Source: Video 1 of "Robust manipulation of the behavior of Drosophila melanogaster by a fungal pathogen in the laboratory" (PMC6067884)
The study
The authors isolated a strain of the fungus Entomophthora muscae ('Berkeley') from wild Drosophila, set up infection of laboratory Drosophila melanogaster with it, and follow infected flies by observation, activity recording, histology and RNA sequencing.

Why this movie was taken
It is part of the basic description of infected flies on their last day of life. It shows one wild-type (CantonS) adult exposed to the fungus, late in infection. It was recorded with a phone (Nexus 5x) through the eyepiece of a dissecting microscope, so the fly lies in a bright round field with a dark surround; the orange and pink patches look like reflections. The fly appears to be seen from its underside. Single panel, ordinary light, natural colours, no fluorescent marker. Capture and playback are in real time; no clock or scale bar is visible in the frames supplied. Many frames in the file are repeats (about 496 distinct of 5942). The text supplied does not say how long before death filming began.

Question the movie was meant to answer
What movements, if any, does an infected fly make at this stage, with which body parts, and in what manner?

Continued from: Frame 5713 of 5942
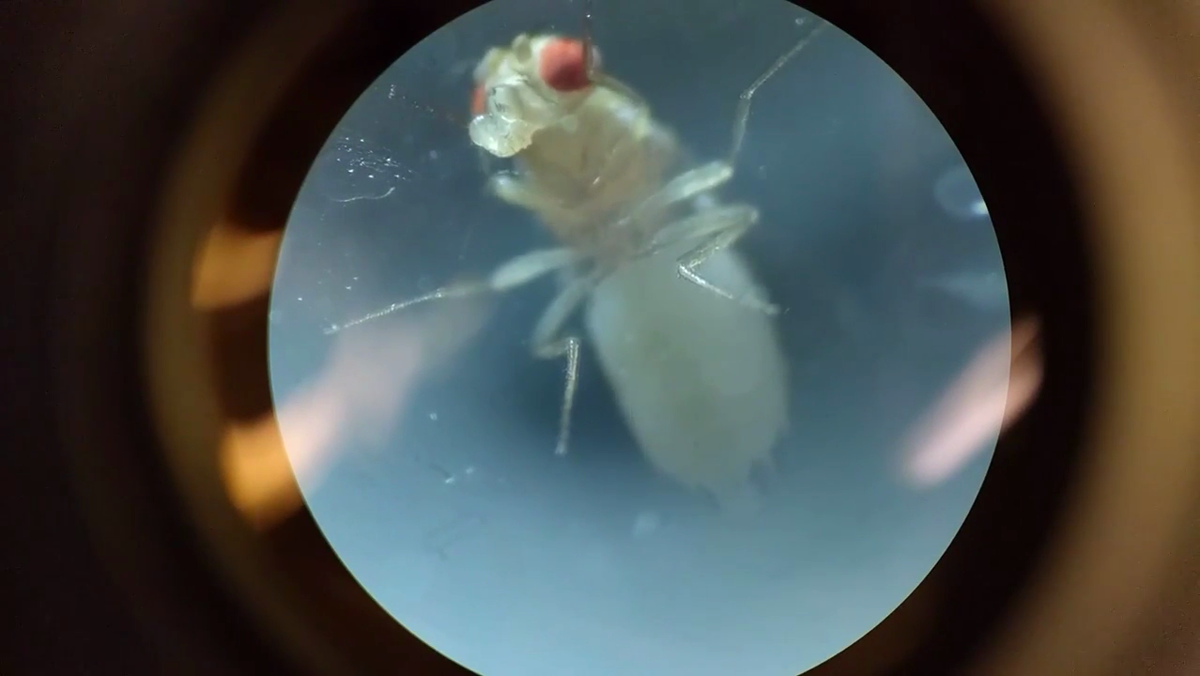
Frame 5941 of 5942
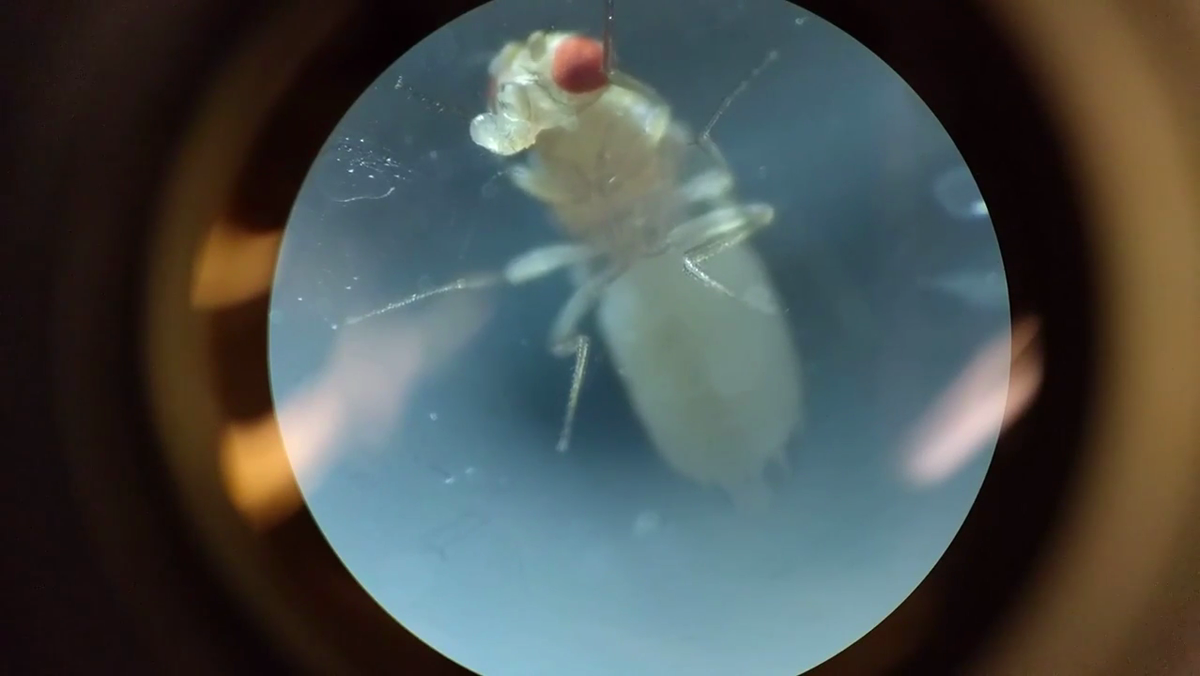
The fly keeps straining without leaving its place, and its proboscis stays extended at the end. The head, thorax and abdomen shift toward the side of the middle leg that last stepped, while the labellum stays in place and protrudes as a rounded knob. Half the shift of the head comes in one jerk, as the foreleg beside the near eye swings forward from a withdrawn position; the labellum does not follow. This strengthens the case for a held tip, although the far eye is nearly hidden, so head roll contributes; no secretion is visible.

The middle foot slides back toward the body as its knee bends, another failed foothold, probably from weak grip or flexor pull. The opposite foreleg briefly extends ahead of its knee, then refolds, and the foreleg that swung ends in another slow withdrawal. Both hind feet stay planted.

Overall, this fly is alive but barely mobile: early proboscis strokes give way to a still, probably held tip and to sporadic, partly coordinated fore- and middle-leg movements, suggesting that motor circuits still work while sustained walking does not. The visible abdomen shows no conidiophores; death is not shown.

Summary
In this infected fly, brain circuits drive the proboscis, thoracic circuits drive the legs, and a fungus shares the body. The opaque abdomen fits fungal filling, but no conidiophores show. No clock is visible, so times are frame numbers.

From 1 to 651 the fly holds its proboscis out with small in-and-out movements, then withdraws it. About eight brief strokes follow, from 709 to 1201, over planted front and middle feet. The whole body slips rearward once (1521 to 1621). After a last small flick near 1890 the labellum becomes a round disc and strokes end; until 4177 the hind legs fold slowly and the head creeps rearward. From 4431 one foreleg repeatedly swings forward and slips back; from 5151 the other joins, and from 5221 the middle legs step sporadically, sometimes in tripod pairs. Most footholds slip and the hind feet barely move.

From about 1921 to the end the labellum keeps its place on the surface, within a tenth of the head's width, while the near eye later moves by several times as much. The tip is probably held. This would suit the fixing of the fly by sticky proboscis secretions known in this infection (PMC10259475), but no secretion is confirmed and the onset is uncertain, because the head itself hardly moved before about 3400. Death is not shown.

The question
Largely answered for this fly. It moves its proboscis, forelegs, middle legs, hind legs, head and body, but does not walk. Proboscis extension is first sustained, then repeated in brief strokes 40 to 110 frames apart, then absent (1 to 1201). The legs first creep and fold (1453 to 4177), then protract quickly and slip back slowly, in loosely coordinated bursts (4431 to 5941). The head and body shift and pivot in several directions around a probably held labellum, without carrying the fly away.

Repeated frames limit the timing of fast strokes. One fly, without a healthy control or known time before death, cannot show whether these movements are typical or caused by the fungus.

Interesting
1. The labellum stops following the head after about 1921, long before the rounded, glassy knob appears (5413, 5941). The knob may therefore be a stuck labellum seen as the head is dragged off it; hemolymph pressure or active extension could add to it. I am confident it stays put, less so of the cause. Side-view video, gentle pulling and staining for secretion would test this.

2. Leg activity returns after a long lull, with fast forward swings and slow slips in both forelegs, one crossing the eye (4431 to 5941). This could be stalled stepping, attempted head grooming, or struggle against the anchor. Renewed movement is clear; its meaning is not. Freeing the proboscis, tracking joints and recording leg motor neurons would distinguish these.

3. Bright droplets are absent at 4421, appear at 4431 exactly where a foreleg's tarsus lands, and remain when it lifts (4571) and at the end. They are probably footprints of tarsal adhesive fluid, known from other insects (PMC8545753); saliva or fungal fluid carried on the foot is not excluded. Clean glass, interference imaging, chemical analysis and comparison with healthy flies would test whether sick flies leave more.

